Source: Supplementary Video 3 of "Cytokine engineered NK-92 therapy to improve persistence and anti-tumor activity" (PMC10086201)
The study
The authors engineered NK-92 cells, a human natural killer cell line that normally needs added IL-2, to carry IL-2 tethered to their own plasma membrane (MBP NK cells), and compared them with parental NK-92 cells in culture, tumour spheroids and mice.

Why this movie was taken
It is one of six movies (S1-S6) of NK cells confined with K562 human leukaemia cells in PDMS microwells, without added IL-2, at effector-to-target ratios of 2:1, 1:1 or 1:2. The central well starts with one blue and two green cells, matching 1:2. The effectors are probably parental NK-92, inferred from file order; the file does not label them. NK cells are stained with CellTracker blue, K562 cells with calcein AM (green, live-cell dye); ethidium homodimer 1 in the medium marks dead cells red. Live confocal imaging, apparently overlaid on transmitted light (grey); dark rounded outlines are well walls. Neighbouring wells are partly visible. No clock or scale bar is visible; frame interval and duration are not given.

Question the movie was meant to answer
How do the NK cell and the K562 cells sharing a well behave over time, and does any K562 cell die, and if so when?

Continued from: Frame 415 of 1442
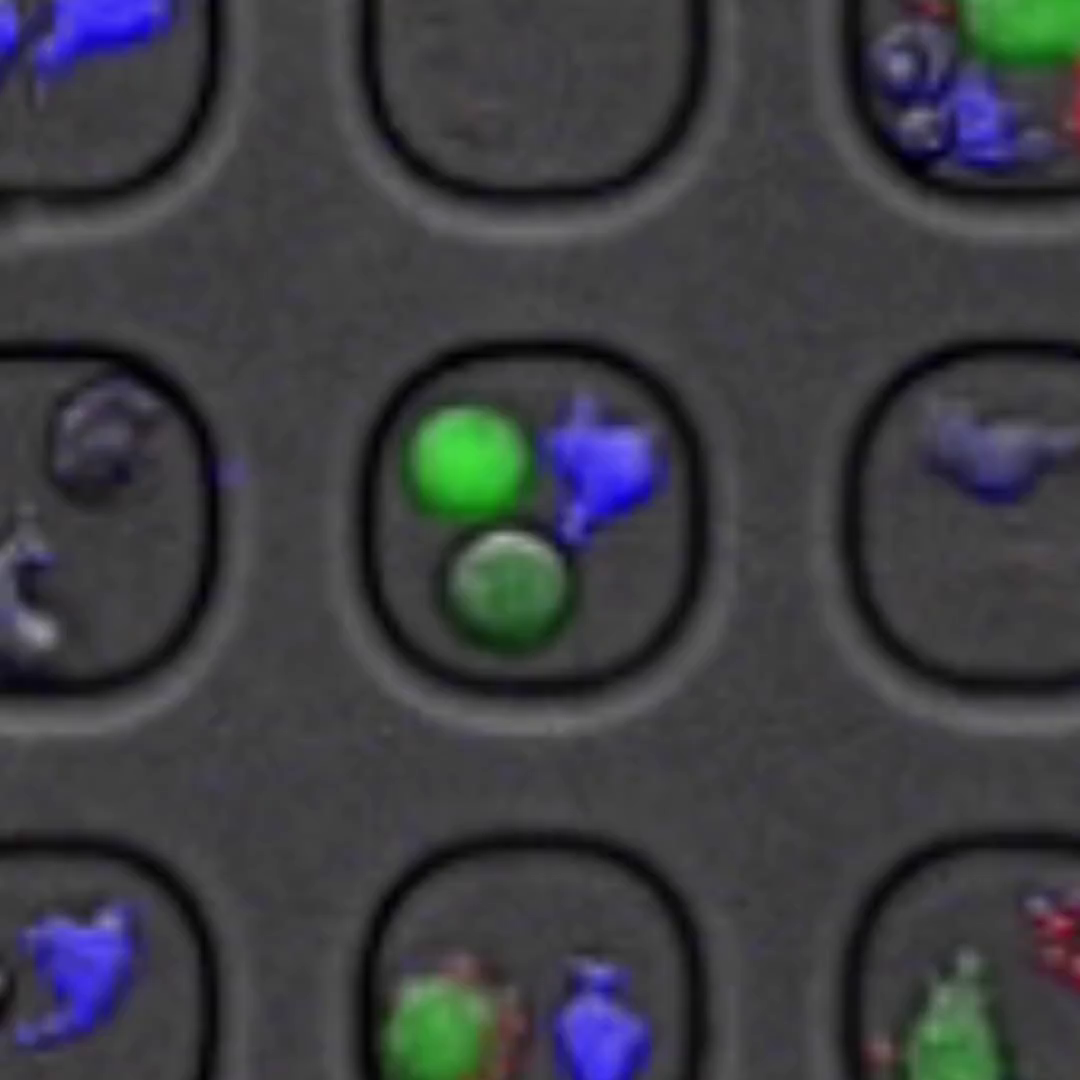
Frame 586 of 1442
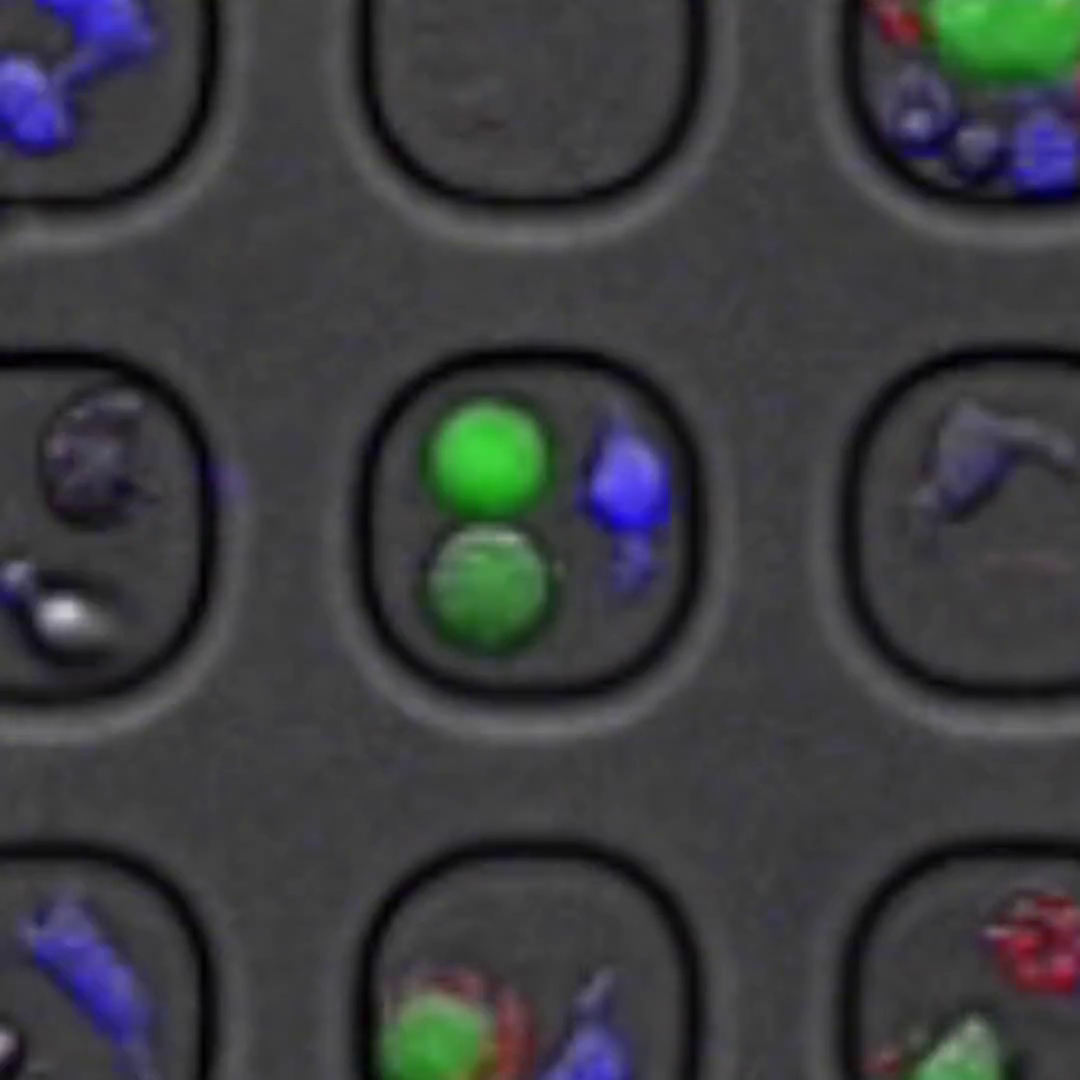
The NK cell has gone through a second cycle of contact and release with the two K562 cells, again without forming a lasting synapse. It first shifted toward the well top, then returned, and its body contracted into a compact form with a tip reaching the cleft. As the body drew away toward the far wall, a thin tail stayed behind, first in the cleft and then against or very near the dim target's flank. That tail has now let go, and the cell lies stretched along the wall with a clear gap to both targets.

The return to the same site suggests that this junction offers weak adhesion, though the small well also limits where the cell can go. The compact stage could have been a brief attempt at conjugation, but the quick repolarisation away favours motile probing, probably with myosin-driven retraction of a uropod.

The targets stay paired and rotate as a unit, so they probably adhere loosely. Both remain round and ethidium-negative. The dim one's calcein has risen by roughly a quarter or more while its neighbour's held steady. That is the opposite of a leak; a change in its thickness or focus, or slight loss of water, could cause it. This contact has caused no visible death.

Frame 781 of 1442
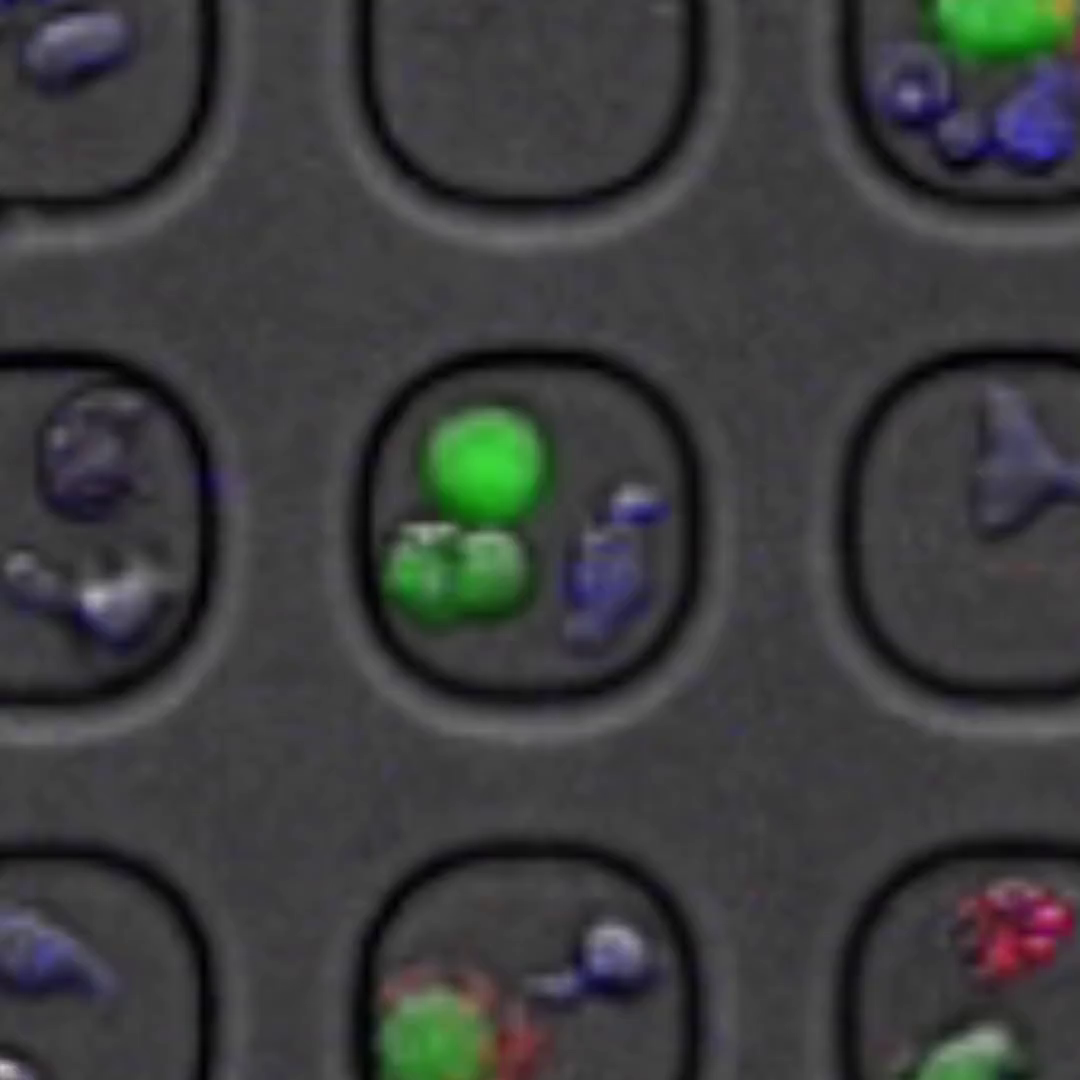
The dim K562 cell has changed abruptly, giving the first possible sign of a lethal hit. The NK cell came back to the targets, first nearing the brighter one, then reaching a thin process into the cleft between them. By the very next image the smooth dim cell was crowded with blebs, and it has since gathered into two lobes, one smooth and one still blebbing. Granzyme-triggered caspases can cleave and activate ROCK1, which makes the actomyosin cortex contract and bleb [PMC8087448] while the membrane still holds; that would explain why calcein has not fallen and ethidium is still excluded. The earlier cleft contacts may therefore not have been harmless, although no broad synapse was seen and the order of events does not prove cause. Cytokinesis with vigorous blebbing could also give two lobes, so death is not established.

The brighter target remains smooth and intact. The NK cell has withdrawn and become ragged and granular, perhaps blebbing or stressed. Its CellTracker has faded steeply. NK cells in the wells on either side faded much earlier and kept changing shape, so one shared change in acquisition cannot explain it; gradual bleaching of unequally loaded cells, or dye loss from intact cells, fits better than lethal damage.

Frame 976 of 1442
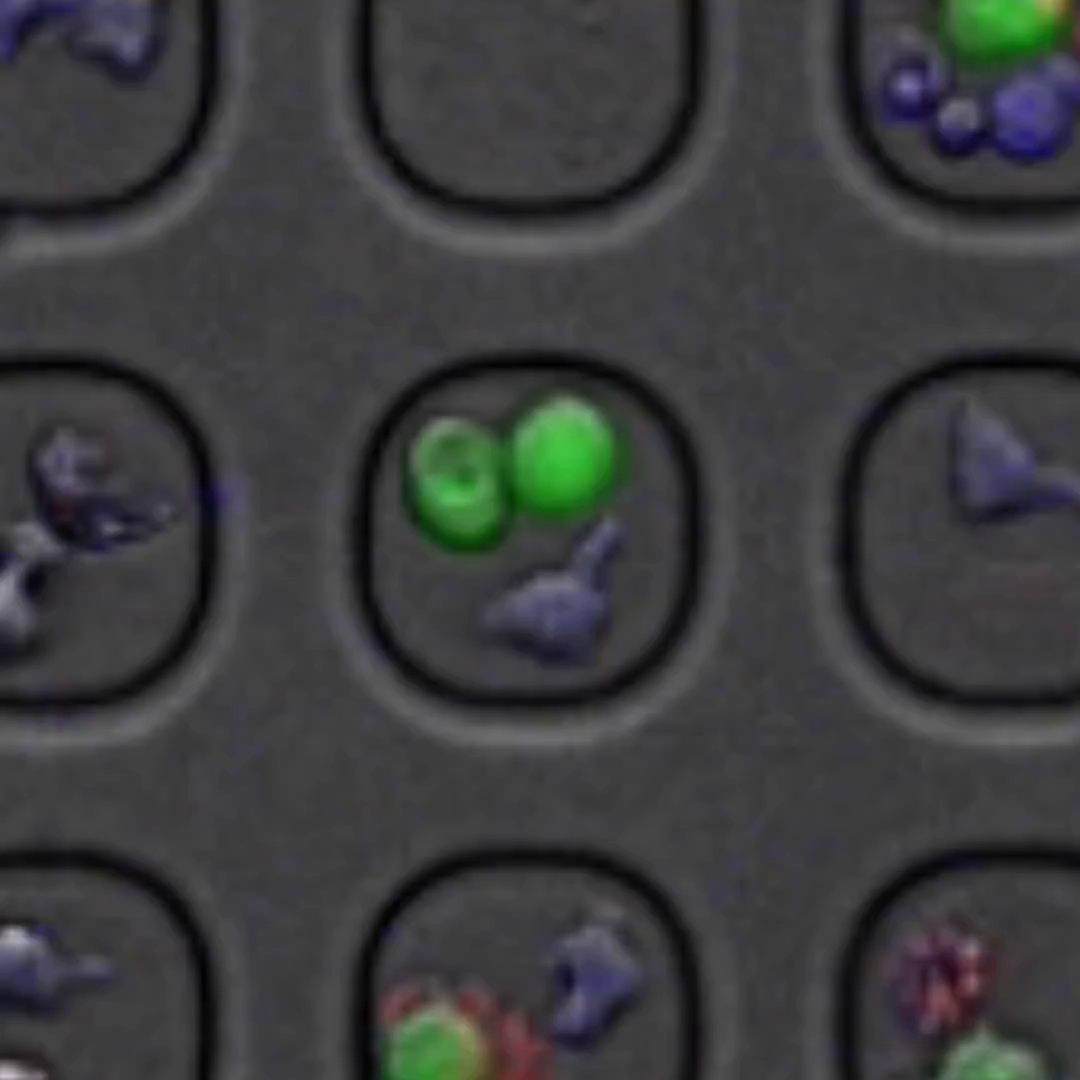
The dim K562 cell has passed through vigorous blebbing without losing its membrane barrier. Blebs first crowded one lobe while the other stayed fairly smooth, then grew into a few larger spheres. These later disappeared and the two lobes gathered into one compact oval with a rounded, vacuole-like inclusion or depression.

Blebs form where pressure pushes membrane off a contracting actomyosin cortex, and can be pulled back if the cortex reassembles. In microwells, NK killing that proceeds with blebbing has been seen to leak calcein slowly [PMC2980494]; here the calcein did not fall, which speaks against that course. Apoptosis remains possible, since caspase-driven blebbing can subside before the membrane fails. The lobes have not separated into two daughters, which weakens my suggestion of normal cytokinesis; failed division or recovery from sublethal injury would also fit.

The NK cell came close again but formed no stable synapse. It has regained a smooth body with a narrow process toward the brighter target, so its earlier raggedness was reversible. That target stays intact; the pair has turned together, consistent with loose adhesion.

In the well to one side, a granular, calcein-negative cell appears to have collapsed into a small, ridged remnant without visible ethidium, so the rounding I described there did not last.

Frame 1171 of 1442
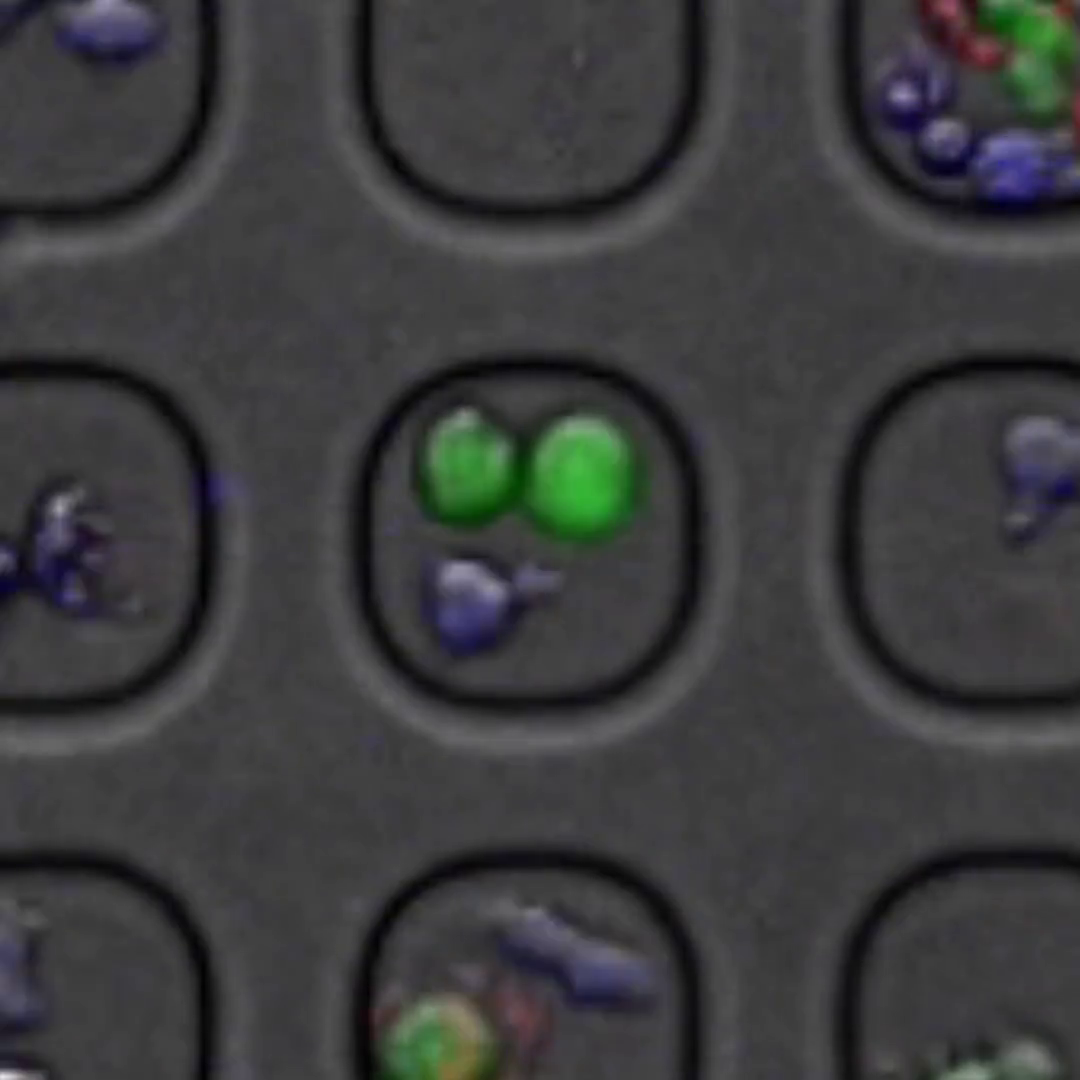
The dim K562 cell has shrunk into a more compact form without losing its membrane barrier. Its width fell by about a seventh while its neighbour kept its size. Its vacuole-like inclusion persisted at first, then faded as the cell shortened, leaving a fairly even calcein signal and a small cap-like bump on the side away from the NK cell. Loss of ions and water during apoptosis could cause such shrinkage, but rotation of an uneven cell, or rounding up after blebbing, could look similar. Calcein retention and ethidium exclusion argue against late lytic death, though not early apoptosis.

The NK cell has not followed up with a stable attack. It briefly pointed toward the cleft, stretched beneath the dim target, then contracted into a rounded body with a short tail, leaving a gap. The brighter target remains intact.

In the well below, ethidium that had bordered a K562 cell now overlies part of its calcein-bearing body, so its membrane may be failing, unless adhering debris lies over it. In the diagonally adjacent well, a calcein-positive mass has abruptly become lobed beside more ethidium-positive material. A cell may be breaking down there, but movement of dead remains into view could contribute.

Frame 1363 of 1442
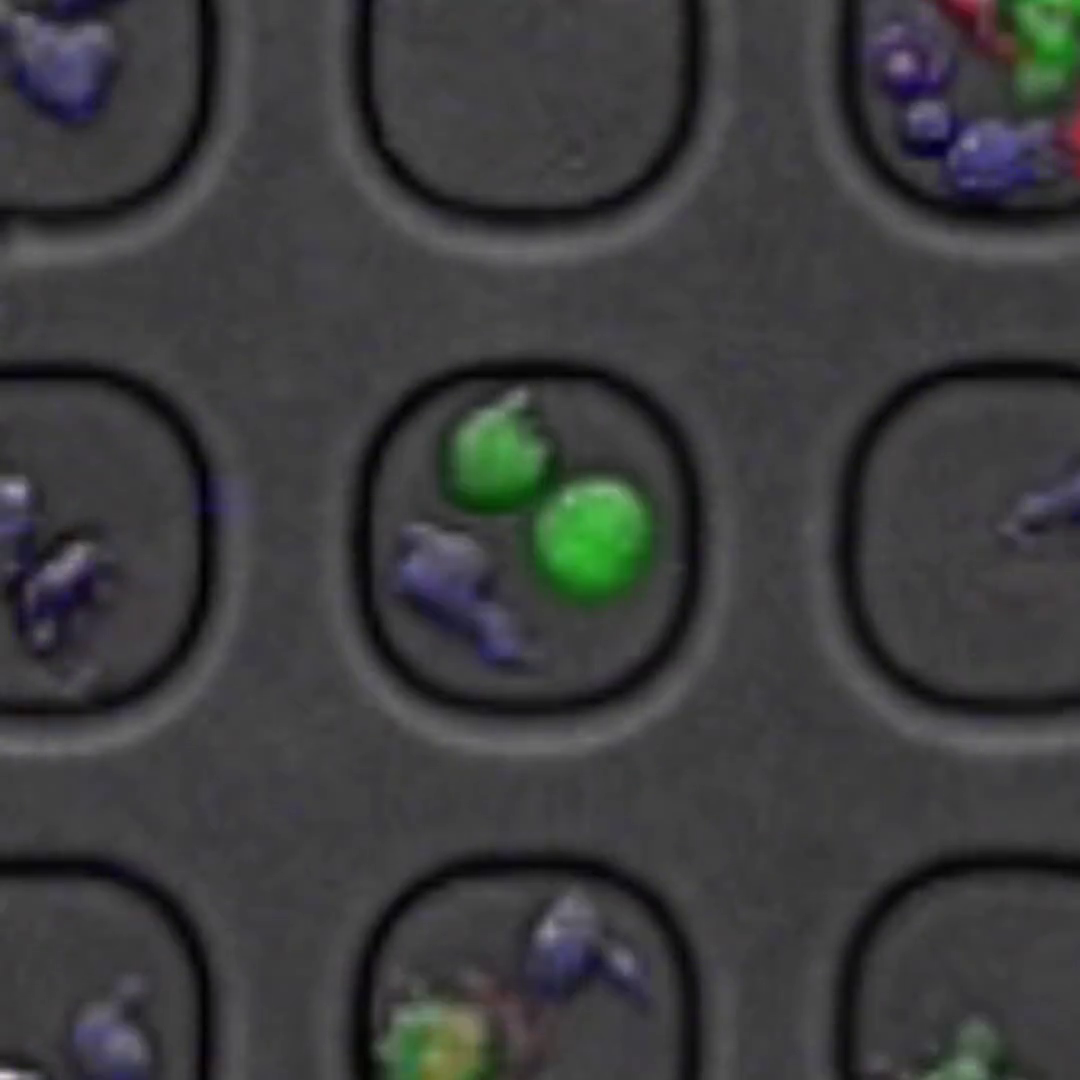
The dim K562 cell remains compact but its surface is still active. Its cap-like bump has become a pointed projection with a smaller one beside it, on the side away from the NK cell. Over this interval they persist rather than swelling and retracting as the earlier blebs did, so they may be actin-supported protrusions or membrane left after blebbing. Once the larger target, it is now the smaller, which fits apoptotic volume loss, although it has stopped shrinking and its calcein is holding. Excluded ethidium still leaves sublethal injury possible and membrane-lytic death unproven.

The NK cell made another brief probe, extending a tapered process to the brighter target's edge near the cleft. It then withdrew, redirected that process away, passed through a four-cornered shape and lengthened again, probably through competing protrusions and myosin contraction. The brighter target moved past its partner toward the well centre but stays round and intact, showing no damage from this contact.

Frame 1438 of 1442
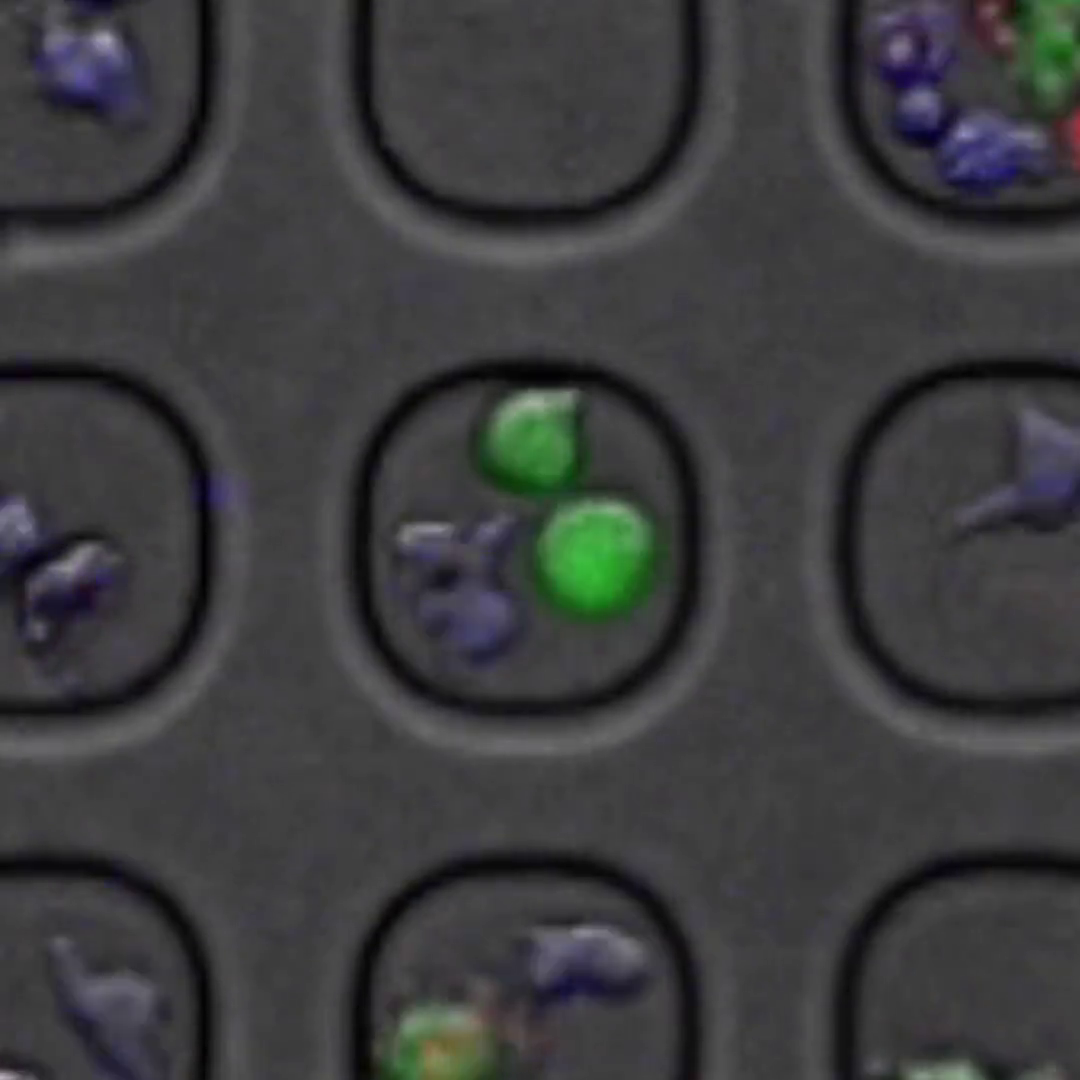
The NK cell ends the clip still probing, with no lasting synapse. From its elongated form it extended a thin process toward the brighter K562 cell, became three-pronged as this neared the target's edge, then remodelled into a lobed body with two arms, one reaching toward the cleft between the targets. Competing actin protrusions, none stabilised by firm adhesion, probably explain this. Its continued reshaping makes lost motility without added IL-2 an unlikely reason for the lack of stable attack.

The dim K562 cell shifted along the upper wall and kept one pointed projection, while the smaller one merged with it or retracted. It stays compact and retains calcein. Ethidium overlapping a calcein-bearing cell in the well below shows the death dye is detectable here, so its absence from both central targets is meaningful. The brighter target looks unharmed. The dim one was altered, perhaps by early apoptosis or sublethal injury, but no K562 death is demonstrated in this well.

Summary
Killing by an NK cell usually requires adhesion to a target, arrest and directed release of perforin and granzymes; here one motile effector scanned two K562 cells without visibly completing that sequence. No clock is shown; the clip is 60 images, each held for about 24 frames, so times are frame numbers.

The NK cell crawled up to and past the brighter K562 cell (frames 1–100), then contracted and repolarised (124–220). It came alongside that target at 271, kept its rear at the cleft between the targets until 343, and released by 367. A second contact at the cleft, then at the dim target's flank (490–562), was lost by 586. Competing actin protrusions and myosin-driven rear retraction probably drove this cycle.

At 634 a thin NK process reached the cleft, and in the next image (658) the dim K562 cell was covered in blebs. It formed two lobes (733–829), became one compact oval by 925, shrank by 1096 and carried pointed projections from about 1243. At 1438 both targets retained calcein and excluded ethidium, while the NK cell was still probing.

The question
The movie answers this partly. The NK cell stayed motile and repeatedly approached both targets, but formed no broad, lasting contact in any image. No K562 death is demonstrated in the central well: ethidium stays undetectable there throughout. The dye could have shown it. In Supplementary Video 6 of the same series a K562 cell near an NK cell loses calcein and then fills with ethidium. The dim cell's blebbing and later shrinkage leave early apoptosis open. In Supplementary Video 2 a K562 cell in a neighbouring well blebs, breaks into vesicles and still holds calcein, so retained calcein does not exclude apoptosis. In the well below, ethidium bordered a K562 cell from about 295 and overlay its body from about 1048; adhering debris could still explain this, so that death is only probable. One well cannot establish an effect of missing IL-2. NK-92 cells maintained in IL-2 are also poor serial killers of K562, perhaps because they express little NKG2D and K562 cells make a granzyme B inhibitor [PMC8976335].

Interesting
First, the dim K562 cell blebbed, formed two lobes, then became compact without membrane failure. Its calcein did not fall, unlike the slow leak reported for NK killing with blebbing in microwells [PMC2980494]. I am confident of the shape change but not its cause: sublethal attack, early apoptosis or failed cytokinesis. A caspase-3 reporter with a chromatin label, and K562-only wells, would separate these.

Second, changes in the dim cell began before it blebbed. Its outline was about a tenth narrower by 271 than at frame 1, and its calcein rose by roughly a quarter or more from 463, while its neighbour did neither. By 1438 it was about 15–20% narrower than its neighbour, and its calcein had gone from about a third to about 70% of its neighbour's, partly because the neighbour faded. Water loss may have concentrated the dye, although focus and cell thickness limit confidence. Three-dimensional volume imaging with a reference dye would test this.

Third, the NK rear returned to the cleft while its front searched elsewhere. The return is fairly clear; weak uropod adhesion is a guess, and confinement could cause it. Imaging LFA-1, calcium and LAMP-1 exposure, with LFA-1 blockade or larger wells, would distinguish adhesion, triggering and chance.

